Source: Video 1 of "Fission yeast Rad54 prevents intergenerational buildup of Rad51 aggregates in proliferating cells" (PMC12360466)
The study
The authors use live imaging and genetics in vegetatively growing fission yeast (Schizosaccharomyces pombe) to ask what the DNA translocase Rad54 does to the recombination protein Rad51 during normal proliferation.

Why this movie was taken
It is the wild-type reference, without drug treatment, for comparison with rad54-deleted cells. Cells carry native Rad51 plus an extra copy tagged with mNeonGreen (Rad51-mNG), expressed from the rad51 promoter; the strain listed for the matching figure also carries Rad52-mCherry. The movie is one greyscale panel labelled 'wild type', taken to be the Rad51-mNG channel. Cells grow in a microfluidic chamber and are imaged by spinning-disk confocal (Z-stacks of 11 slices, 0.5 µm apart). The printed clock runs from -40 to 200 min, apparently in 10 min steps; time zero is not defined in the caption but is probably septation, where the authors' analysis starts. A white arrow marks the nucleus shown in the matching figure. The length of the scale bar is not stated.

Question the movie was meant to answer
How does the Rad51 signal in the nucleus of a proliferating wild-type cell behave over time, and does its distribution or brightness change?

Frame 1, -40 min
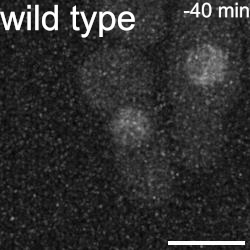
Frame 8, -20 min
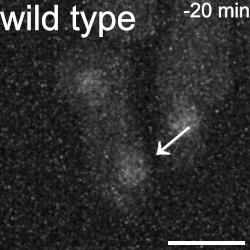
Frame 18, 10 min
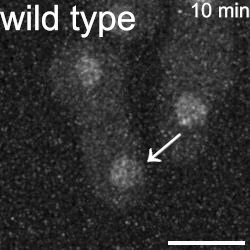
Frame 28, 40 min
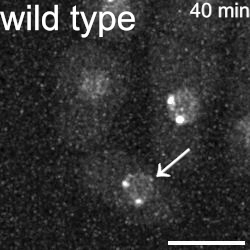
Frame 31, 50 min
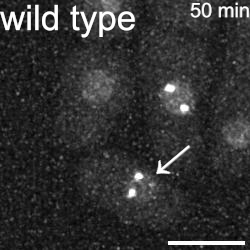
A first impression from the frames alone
The nuclear Rad51-mNG pool seems to fade 10 to 20 min before each nuclear division, then rebuilds in the daughters. Seen: before each observed division the single nucleus becomes dimmer and softer while still undivided. The daughters start dim and then become brighter and more compact over 20 to 30 min. At 170 min the arrowed nucleus fades while a neighbouring daughter nucleus stays bright, so a field-wide focus shift does not explain it. Inference: wild-type cells may lower nuclear Rad51 by export, degradation or reduced import as mitosis approaches, in a programme separate from focus clearance because the foci were already gone. Local defocus or nuclear enlargement diluting the pool could give the same look.

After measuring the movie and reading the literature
Nuclear Rad51 dims briefly around nuclear division
In this one movie of healthy fission yeast, the diffuse nuclear glow of the DNA-repair protein Rad51 dropped by about a fifth to a third in the last image before each of the four nuclear divisions seen, but no control shows whether Rad51 leaves, is destroyed, or only looks dimmer as the nucleus starts to divide.

No test available here can name the cause: there is no matched inert nuclear protein, no spindle-pole marker in these cells, and no 3D stack. What can be said is what is seen.

Between foci, wild-type fission yeast nuclei hold a diffuse pool of Rad51-mNG. In 4 of 4 observed divisions, from two families in one field, this pool is dimmer in the last undivided frame. Signal above cytoplasm times area falls 22-30%; in 68 other ten-minute steps the worst fall was 21%. A fifth nucleus falls 45% but is not seen to divide. Other measures separate less well: mean intensity has one larger unrelated fall, and the neighbour's two fades are within the range of other steps once scaled by radius cubed. A degenerate Gaussian integral barely falls for the neighbour. Radius hardly changes, cytoplasm does not dim, and neighbours stay bright at 170 min, so in-plane swelling and a field-wide dimming are unlikely.

A slow late-G2 decline runs through two of three nuclei followed long enough; in all three the last step drops further, by 16-43%. Recovery is clear in 2 of 3 daughter pairs; the last pair hardly recovers before the movie ends.

In rad54-deleted cells 1 of 3 divisions repeats clearly. The others change 5% and 13%, in elongated nuclei holding bright Rad51 bodies. This does not settle whether Rad54 matters.

"10 to 20 minutes before division" is finer than ten-minute sampling allows, and the fade frame may already be mitotic, though nuclear shape does not show it. I favour, at about even odds, a reversible drop around mitotic entry that is not specific to Rad51. A Rad51-specific programme and a z-shape or projection effect each remain possible. Cytoplasm in the arrowed cell is flat, but the expected rise is below the error, so export is untested.

The reader's view that the fade is separate from focus clearance holds in time: the arrowed foci were gone about 80 min earlier, and the paper puts focus loss about 65 min before spindle-pole splitting. Fig 4C shows the dimming of this same cell but the passages read do not discuss it. Pcn1 in Fig 6B is a mixed control.

The nearest known case is Cdc2, which leaves the nucleus in anaphase and returns; an NLS reporter leaks later, after anaphase onset. The remaining novelty is small: a weaker, similar pattern for diffuse Rad51 in one movie. The authors' Rad51-mNG stacks with Sad1-mCherry or mCherry-Pcn1 could test much of it.

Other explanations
1. Rad51-specific programme (export, less import, degradation), about 25%. For: in 2 of 2 detrended observed divisions, and in the sister, the drop exceeds the G2 trend; Pcn1 visible in one elongated nucleus. Against: fast return in 2 of 3 pairs argues against degradation; no matched control. Arrowed-cell cytoplasm is flat, 20.24+/-0.45 to 20.17+/-0.43, but the rise expected from export is about 0.6 units (assuming a nucleus about 8% of cell volume), so this test cannot separate export from loss.
2. Projection, nuclear shape in z, or local defocus, about 25%. For: the movie is a flat rendering (Methods mention maximum projections for representative images, not explicitly for this movie); both nuclei fade in the same frame at -30 min; the neighbour's two falls are within the other steps when scaled by radius cubed. Against: cytoplasm does not dim at -30 (18.1 to 20.3; 24.6 to 24.3), neighbours stay bright at 170 min, and fades follow divisions at three clock times.
3. Bleaching or display change: under 2%; daughters brighten, background constant.
4. Late focus dissolution: unlikely; arrowed-nucleus foci were gone by 90 min, about 80 min before its fade.

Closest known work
Nearest opened: PMC9457408 (passages). Cdc2-mNG leaves the fission yeast nucleus as it elongates in anaphase and re-accumulates after division. Same: nuclear loss and return around division. Differs: another protein, a loss down to the whole-cell level, with a nuclear marker. What is left as new: the diffuse Rad51 pool does something similar, more weakly, in 4 of 4 divisions of one movie, without a marker.
PMC12360466 (source, opened): same cell; reports focus clearance, shows but does not discuss the diffuse fade.
PMC11148042 (opened, passages): NLS-GFP-betaGal lost from the anaphase midregion about 10 min after anaphase onset; later and local.
PMC4735346 (opened, passages): review; in closed mitosis the Ran gradient and pores persist, mixing occurs in meiosis II; argues against a general leak.
PMC9410708 (opened, passages): nuclear volume grows with the cell; no Rad51.
PMC2719694 (opened, passages): vertebrate BRCA2 C-terminus links Rad51 focus disassembly to mitotic entry; foci, not the soluble pool.
PMC8433380 (abstract only): human RAD51 acts on mitotic chromatin.
Eight searches found no report of a diffuse Rad51 fall before division in fission yeast.

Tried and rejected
A free Gaussian fit was degenerate (base and width traded off). Its peak amplitude fell in 4 of 4 divisions, but its integral fell clearly only for the arrowed nuclei (151 to 128 and 231 to 175 thousand) and hardly for the neighbour (285 to 268; 232 to 234). It was replaced by a flat-disk fit with local cytoplasm.
An apparent cytoplasmic rise in the elongating rad54-deleted cell (26.5 to 33.5 at 260 min) vanished when a wider zone was excluded (28.2 to 28.9 +/-1.0): nuclear spill.
In-plane swelling, bleaching and field-wide dimming were rejected. Mild elongation as evidence of mitosis was dropped: it is within the range of non-dividing nuclei. A first cytoplasm script failed and was rerun. Whole-cell totals were not used because cells touch.

